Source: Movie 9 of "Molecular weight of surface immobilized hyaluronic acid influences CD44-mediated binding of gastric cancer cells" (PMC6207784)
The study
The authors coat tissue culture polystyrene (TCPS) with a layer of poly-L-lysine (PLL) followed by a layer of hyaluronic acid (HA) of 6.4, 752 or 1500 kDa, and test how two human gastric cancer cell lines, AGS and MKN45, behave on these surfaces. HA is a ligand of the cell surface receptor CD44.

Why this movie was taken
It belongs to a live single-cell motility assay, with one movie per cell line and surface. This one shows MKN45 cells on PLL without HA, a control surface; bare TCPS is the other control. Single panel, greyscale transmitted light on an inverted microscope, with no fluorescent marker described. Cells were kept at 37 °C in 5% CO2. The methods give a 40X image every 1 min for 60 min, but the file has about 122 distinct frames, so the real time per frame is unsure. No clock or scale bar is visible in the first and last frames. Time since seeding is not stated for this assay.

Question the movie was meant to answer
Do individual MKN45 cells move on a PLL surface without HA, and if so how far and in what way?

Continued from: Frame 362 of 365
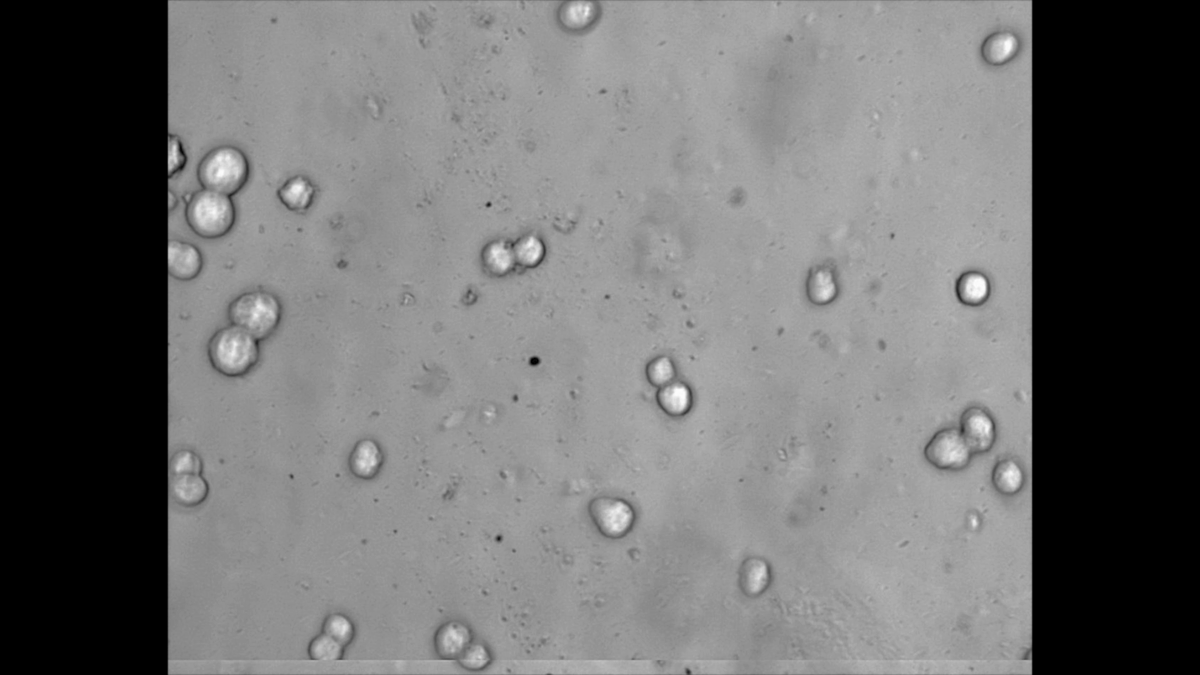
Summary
MKN45 cells on PLL without HA stay mostly round, and their attachment varies from cell to cell. Charge-based binding to PLL probably holds them at small contact sites, so some stay fixed, some pivot and others are carried off. The file shows a new image every six frames, 61 in all, which matches the stated one image per minute for an hour.

By frame 7 (1 min) a large pair and a trio had shifted, and by frame 43 (7 min) most loose single cells had gone. Through frame 175 (29 min) the remaining cells mainly pivoted about intact contacts, apart from one cell swept away before frame 103 (17 min). New cells arrived abruptly from frame 151 (25 min), three of them together by frame 181 (30 min); some then held, others rocked or slipped. From frame 199 to 362 (33–60 min) the loosest moved in bursts, often together, while the large left-hand pairs held. Fluid drag on unequal attachments, plus cells settling from suspension, explains most of this best. I saw no clear lamellipodium and no division.

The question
The movie answers this partly. Individual MKN45 cells do change position, but the movement looks mostly passive. Well-held cells shifted by a fraction of a diameter or pivoted, while loose cells travelled from half a diameter to several diameters, at up to about four diameters per minute. Shared timing among unconnected cells (frames 55, 277 and 355–361) favours fluid drag over crawling. One arrival was a blurred disc above or below focus at frame 265 and a sharp cell at 271, which fits settling. Round MKN45 cells also drift and accumulate in the study's movies on bare TCPS and on 1500 kDa HA, and AGS cells accumulate on PLL, so passive arrival belongs to the assay rather than to PLL alone.

The best hint of active movement is the large pear-shaped cell at frame 337, but its later slip with other cells weakens it. Slow or amoeboid migration is not excluded. Without a scale bar I cannot give micrometres, and this movie alone cannot show what HA changes.

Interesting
First, most of the cells that held throughout belong to touching pairs, while most early single cells left. A partner may add a second anchor, or paired cells may have attached earlier. Confidence is low: a trio and an upper-edge pair also left, and the lone cell and three later single arrivals held almost still for 20–30 minutes. Graded flow in a chamber, scoring detachment of singles and pairs, would test this.

Second, attached cells were active without travelling. The small pair below the large left-hand pairs turned slowly by about 50 degrees over the hour, and the central pair swung back and forth. One central partner and an edge cell became rough, the mobile pair's lower partner formed and lost a cleft, and the small cell beside the upper left-hand pair became pointed, then knobbly. They may be making blebs or short protrusions that fail to grip PLL, or some may be dying. Confidence is moderate that the shapes changed and low on the cause; live actin imaging with a viability dye would separate these.

Third, the dark band in a large paired cell lasts until frame 13, is lost as focus shifts, and is absent when focus returns at frame 199, with no division seen. This weakens my metaphase guess, although mitotic exit without cleavage, rotation or focus could also remove it. Confidence is low; a live DNA label would decide.

